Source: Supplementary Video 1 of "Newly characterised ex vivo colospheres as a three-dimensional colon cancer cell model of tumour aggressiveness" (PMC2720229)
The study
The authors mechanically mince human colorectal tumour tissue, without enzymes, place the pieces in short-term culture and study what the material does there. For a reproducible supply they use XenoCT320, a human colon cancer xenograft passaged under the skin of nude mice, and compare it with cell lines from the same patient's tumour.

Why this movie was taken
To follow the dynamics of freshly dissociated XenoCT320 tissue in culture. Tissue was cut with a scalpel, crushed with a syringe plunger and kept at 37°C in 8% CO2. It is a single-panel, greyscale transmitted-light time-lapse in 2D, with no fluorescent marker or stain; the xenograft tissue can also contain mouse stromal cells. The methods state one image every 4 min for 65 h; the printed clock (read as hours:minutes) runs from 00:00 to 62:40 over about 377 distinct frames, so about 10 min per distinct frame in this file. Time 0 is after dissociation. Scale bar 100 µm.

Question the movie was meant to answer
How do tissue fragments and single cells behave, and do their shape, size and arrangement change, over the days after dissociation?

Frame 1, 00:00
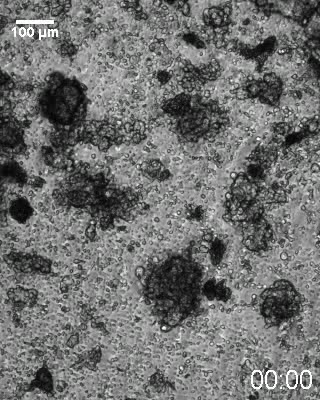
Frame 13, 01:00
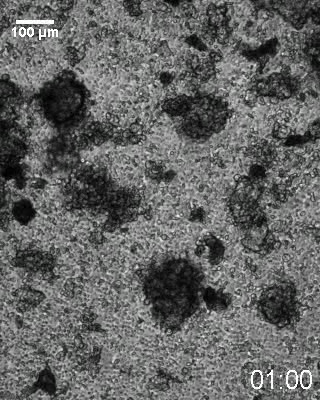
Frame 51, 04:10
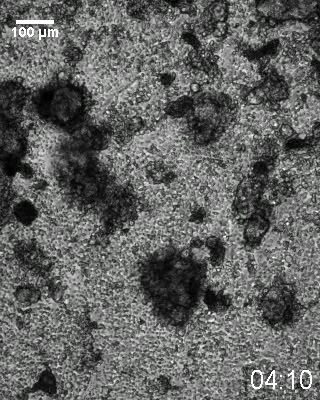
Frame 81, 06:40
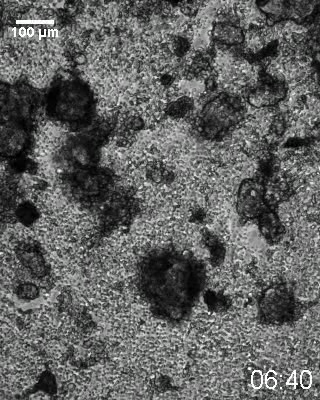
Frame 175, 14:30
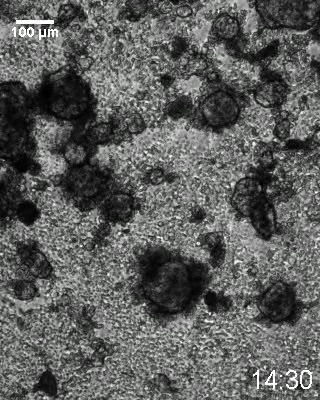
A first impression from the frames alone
Tumour spheres form by remodelling of existing cell groups within hours, not by outgrowth from single cells. Frames: ragged heaps with visible rounded cells gain continuous rims by about 06:40, and the upper-centre body is nearly circular by 12:00-14:30 with little enlargement. Known: this is too fast for repeated division, and epithelial groups that keep their junctions can round under cortical tension. Inference: sphere formation in such mechanical preparations need not report clonal growth or stem-like cells. It would be a property of cohesive multicellular fragments.

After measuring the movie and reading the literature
Some torn tumour clumps round up into spheres
In this movie three of eight ragged tumour clumps followed became smooth round bodies within about half a day, apparently by rearranging cells already there, which is what the paper's authors reported for their larger spheres.

The clonality, stem-cell and mechanism parts of this finding cannot be tested here: the movie has no label, no inhibitor and no single-cell comparison. What it shows is narrower, and the authors had already said it.

Eight bodies were followed in one field. By 14:30 three are near-circular by eye and have more continuous rims than every control site: the upper-centre body, one small lower-left body and one at the top edge. Only the upper-centre body shows a rise well beyond noise. It starts as a lumpy heap beside a dark satellite, is incompletely outlined at 06:40, and has a closed circular rim from about 09:00. Its rim fraction goes from 0.31±0.05 to 0.64±0.07 against 0.26-0.55 at ten control sites, and the fitted centre becomes fixed. The two smaller bodies already scored 0.60-0.63 early and end at 0.71-0.75, so their rounding rests mainly on the images.

Five of eight do not pass. The right pair stays oval, and upper-right, lower-right and the upper lower-left body stay within control range. The upper-centre footprint changes by only 6% by 14:30, but the lower-right one grows 29% and nearly doubles later. These areas have no valid inert control. The median rim score also fails to separate the upper-centre body from one control site.

For the three that rounded, remodelling of an existing heap is the best explanation, about 85% likely: the heap is visible at the start, and a single cell could not produce a 94 µm body in half a day. Loss of loose cells from a compact core, and joining of small groups, remain possible contributors. Colorectal DLD-1 cell masses round over similar hours, dependent on α-catenin but without high tension, so the cortical-tension wording is not supported.

The paper states from this video that spheres above 50 µm arise by remodelling of tissue fragments and smaller ones by aggregation of single cells. Figure 4 shows the same in another field by 13 h, and the Discussion separates these from spheres grown from single-cell suspensions over weeks. The nearest independent paper reports reformation of disrupted colorectal spheroids within hours, with increased stemness; that warns against reading rounding as unrelated to stem-like state. The mixed-colour test and the aggregation caveat are published for mammospheres.

What is left is a measured time course for one body and a reminder that such spheres need not be clonal, which already follows from the authors' own sentence.

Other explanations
1. Loose and dead cells fall away from a compact core or gland that was already there. Ragged skirts and the shrinking upper-centre outline fit it. No test here separates it from compaction. About 30% as a contributor.
2. Aggregation or merging of single cells and small groups, reported by the authors for spheres under 50 µm. The lower lower-left body (about 50 µm) is at that limit, and the top body may include a merger. About 30% as a contributor.
3. Proliferation as the cause of rounding by 14:30: under 5% for upper-centre (no enlargement). Not excluded for the lower-right enlargement; Ki67-positive cells are reported. Added debris, spreading and darkening also confound that growth.
4. Focus or contrast change creating a rim: about 5% for upper-centre, about 15% for the two smaller bodies, where background gains texture and the measured rise is small.

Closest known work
Nearest: PMC2720229, the source itself (opened): states this conclusion from this movie. Left as new: a measured time course for one body, the partial counts, and the explicit clonality caveat; no new biology.
PMC5882311 (opened): disrupted colorectal spheroids reform within a few hours; cites earlier formation from clusters within several hours. Differs: established spheroid lines. It reports increased stemness after disruption and reformation, which cuts against treating rounding as unrelated to stem-like state.
PMC10511042 (opened): DLD-1 masses round at 5-18 h by rearrangement, α-catenin dependent. Differs: cell line, engineered shapes.
PMC4114130 (opened): minced colorectal tumour fragments form spheroids in 2-5 days. Differs: slower, agar-coated flasks.
PMC7865010 (opened): mixed GFP and mCherry breast cells gave only 32% single-colour mammospheres in low-attachment wells against 65% when tethered; the proposed mixing test and caveat are known for another sphere assay.
PMC5354432 (opened): spheroid method based on keeping cell-cell contact.
PMC3076886 (original of that method): could not be opened.

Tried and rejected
Contour circularity: smoothness penalty gives 0.93 even to the ragged heap; the trace collapses at frames 189-205. Single-frame circle score: too noisy, some background matches it. The median score was kept but does not discriminate; rim fraction and centre stability with matched controls were used. The inert-debris area control had a misplaced box, so the footprint measurements have no valid inert control. Upper-left area includes neighbours and was not used.

